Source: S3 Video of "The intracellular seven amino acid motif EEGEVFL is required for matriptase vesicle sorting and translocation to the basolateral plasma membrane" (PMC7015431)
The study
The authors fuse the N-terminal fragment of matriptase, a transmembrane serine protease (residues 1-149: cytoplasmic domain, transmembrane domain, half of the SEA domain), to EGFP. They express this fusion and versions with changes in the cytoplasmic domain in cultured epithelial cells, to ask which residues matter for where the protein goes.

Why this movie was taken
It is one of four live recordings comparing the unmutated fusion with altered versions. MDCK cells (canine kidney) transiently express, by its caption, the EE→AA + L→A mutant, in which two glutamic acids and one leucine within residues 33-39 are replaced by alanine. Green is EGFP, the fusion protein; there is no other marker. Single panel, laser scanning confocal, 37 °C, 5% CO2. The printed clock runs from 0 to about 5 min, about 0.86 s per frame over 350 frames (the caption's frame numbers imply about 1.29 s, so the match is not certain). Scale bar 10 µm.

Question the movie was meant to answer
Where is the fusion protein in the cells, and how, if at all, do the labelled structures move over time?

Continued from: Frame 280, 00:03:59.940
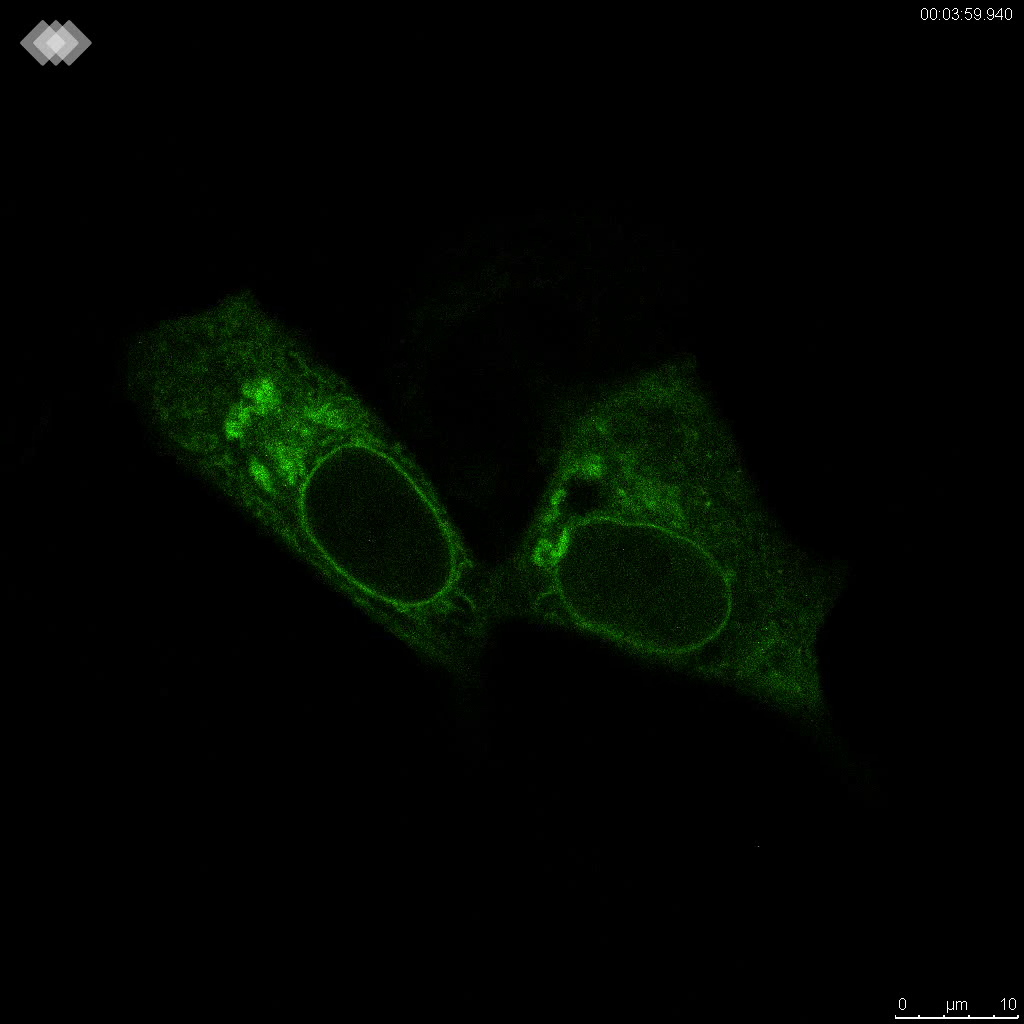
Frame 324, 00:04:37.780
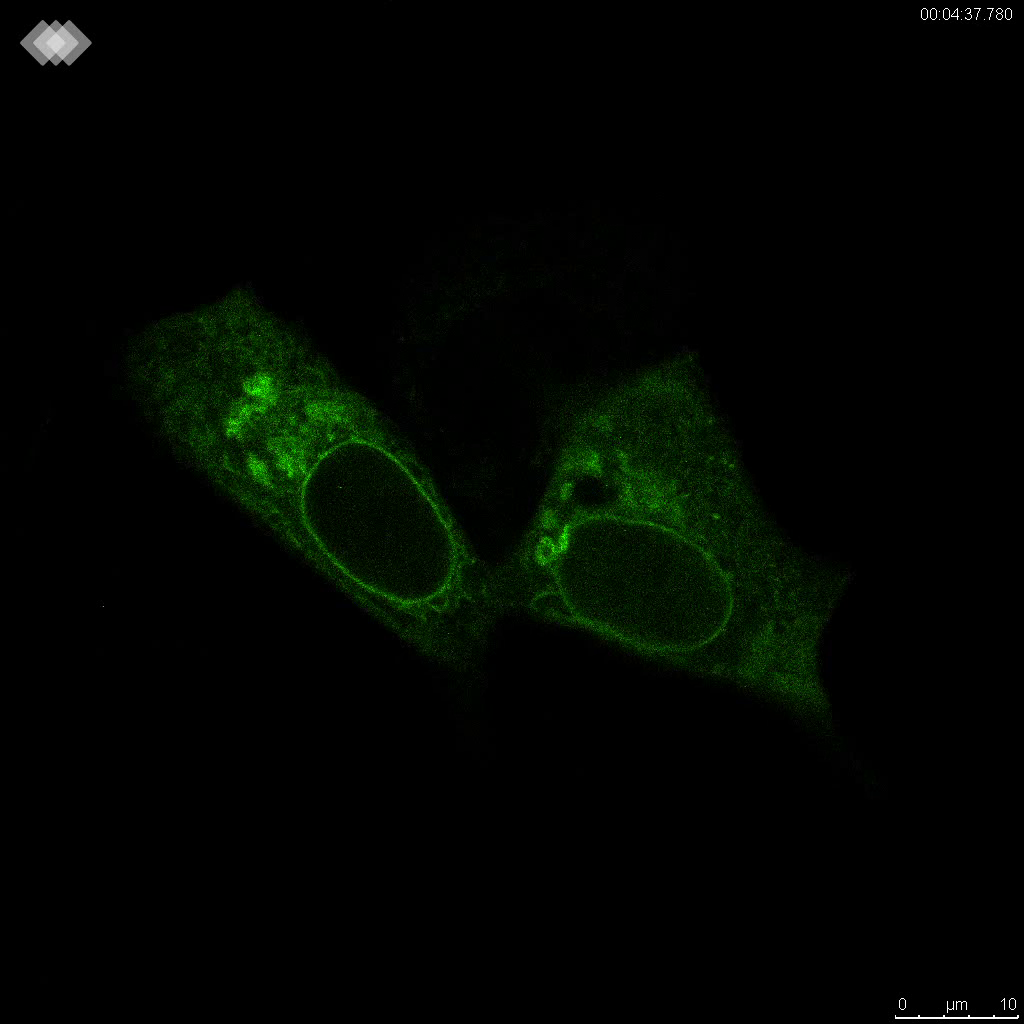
The second cell's membrane row beside the unlabelled round space now looks divided. The beaded string resolves within about 20 s into a short rod below the knot and a rounder body nearer the ring, and these stay apart for the last 20 s. A tubule that pinched or pulled apart would do this, and the persistence makes a real break more likely than before, though thin links outside the optical section remain possible. The pieces stay within about 1 µm of their places, so none has left as a carrier.

The curled membrane below remains a closed ring with a clear dark centre, still touching the thick element on the nuclear envelope; that contact probably anchors it. Finer ER is quicker to change: the nearby arched tubule flattens around 4:27 and arches again while attached to the rim. In the first cell, a small loop close to the nuclear rim becomes clearer as the outer arc shortens.

The first cell's large bodies stay anchored, the uppermost keeping its enlarged size. The mutant fusion still marks both nuclear envelopes, without a surface outline.

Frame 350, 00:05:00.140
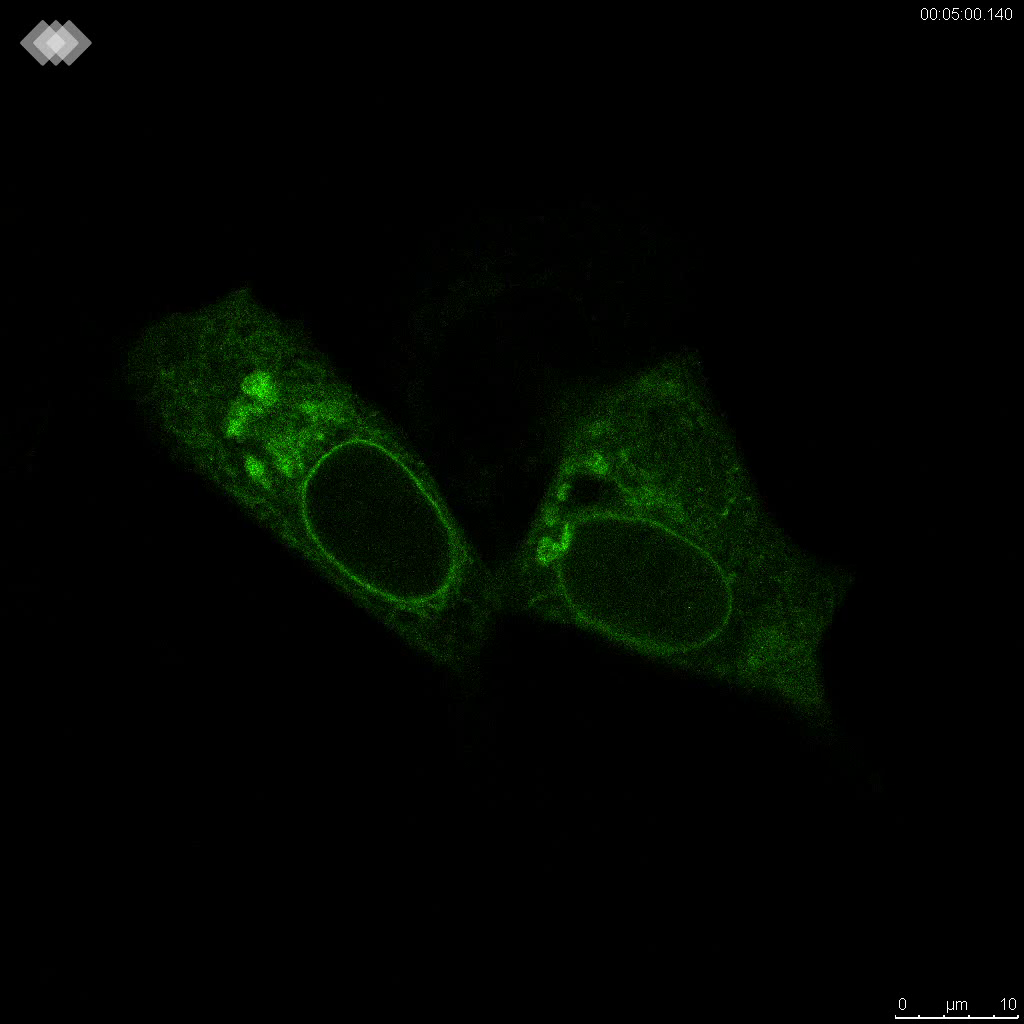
The second cell keeps its curled membrane closed at the facing nuclear pole. The ring's outline and size hold to the end, its rim about 1.3 µm across, and the dark centre only becomes shallower around 4:43–4:55 before clearing somewhat. It stays joined to the thick element on the nuclear envelope, so it is probably a stable, tethered ER tubule or small sheet, with slight tilting through the optical section. The arched tubule nearby stretches to over 2 µm, then dims and seems to part from the nuclear rim.

The row beside the unlabelled space stays in separate pieces, which supports a break but does not prove one. That space keeps its area and a slightly oval shape, so the break has not visibly deformed it.

The first cell's large bodies change little and stay anchored. After five minutes the mutant fusion still marks both nuclear envelopes, with no clear surface outline or directed carrier. This fits poor ER exit; cells expressing the unmutated fusion, filmed in the same way, instead outline their surface and carry many moving vesicles, so the difference goes with the altered residues, though few cells were compared.

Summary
Matriptase is inserted into the ER membrane and normally leaves by COPII vesicles for the Golgi and plasma membrane; its cytosolic tail can influence these steps. In these two MDCK cells, the EE→AA + L→A fusion stays largely in ER-like membranes from 0:00 to 5:00, marking both nuclear envelopes and a cytoplasmic mesh. The host membrane remains active. Fine tubules near the facing nuclear poles bend, branch and reconnect within seconds to tens of seconds, though one in the second cell persists from about 1:20 almost to the end. In the second cell, membrane beside the nuclear envelope curls into a rounded body by 2:48, opens to a C from about 3:00 to 3:30, then stays a closed ring to 5:00, always touching its base. The row beside the unlabelled space alternates between a ring with a thin link (until about 2:43, and again from 3:30 to 3:43) and a filled oval body with a thicker link, then splits into pieces from about 3:57. In the first cell, the uppermost large body enlarges between 3:44 and 4:01 while the lower one shrinks over the movie; neither leaves the nucleus. Microtubules and motors probably drive the fine remodelling; focus shifts may exaggerate it.

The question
The movie answers this fairly well for location: the nuclear rims and mesh from 0:00 to 5:00 place much of the fusion in the ER, with no distinct plasma-membrane outline. The large bright bodies cannot be assigned to ER, Golgi or endosomes without a second marker. Movement is mainly local remodelling, as at 1:20, 2:48 and 3:57. A few small puncta in the second cell can be followed (0:09–0:44, 1:45–2:14, 2:21–3:01), but they wander or drift no more than about 2 µm, and fast carriers could be missed. In the companion recording of the unmutated fusion, the same reading gives the opposite picture: both cells have a bright surface outline and dozens of vesicles, many moving several micrometres. Cells expressing the 33–39 deletion resemble this mutant, with ER-like rims and mesh. So loss of surface and vesicle labelling goes with loss of these residues. Poor ER exit is the simplest reading, but export was not measured and few cells were filmed. In growth-factor precursors a similar glutamate-pair-and-leucine motif acts in basolateral sorting (PMC10940456), so a later sorting defect is not excluded.

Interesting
1. The second cell's curled membrane stays against the nuclear envelope from 2:48 to 5:00, opening once and closing again. It could be a tethered ER sheet or whorl favoured by overexpression. Weak EGFP–EGFP association has been proposed to stack ER, but monomeric tags also allow it (PMC2737311, PMC8430881). I am fairly sure of the contact, unsure of the cause. Lower expression, monomeric EGFP, an independent ER marker and correlative electron microscopy would test this.

2. The first cell's uppermost large body grows about fourfold in bright area within 17 s near 3:50, while the lower body loses about half its bright area over five minutes. Fusion could be gathering in specialised ER, Golgi or degradative membrane, but opposite changes in neighbours also fit a tilt or focus drift. Z-stacks with organelle markers would separate these, photobleaching would test exchange with the ER, and proteasome or lysosome inhibitors would test turnover.

3. The second cell's nucleus holds diffuse EGFP, at about 40% of its perinuclear level and above the first cell's nucleus, with darker patches that are probably nucleoli. Some fusion may never have been inserted in the ER membrane, or a fragment carrying EGFP may be soluble; out-of-focus ER could add to it. In the companion movie the tail-deleted fusion fills both nucleus and cytosol, so the tail may matter for insertion. Confidence is low. Membrane fractionation, a blot for cleaved EGFP and nuclear photobleaching would test it.

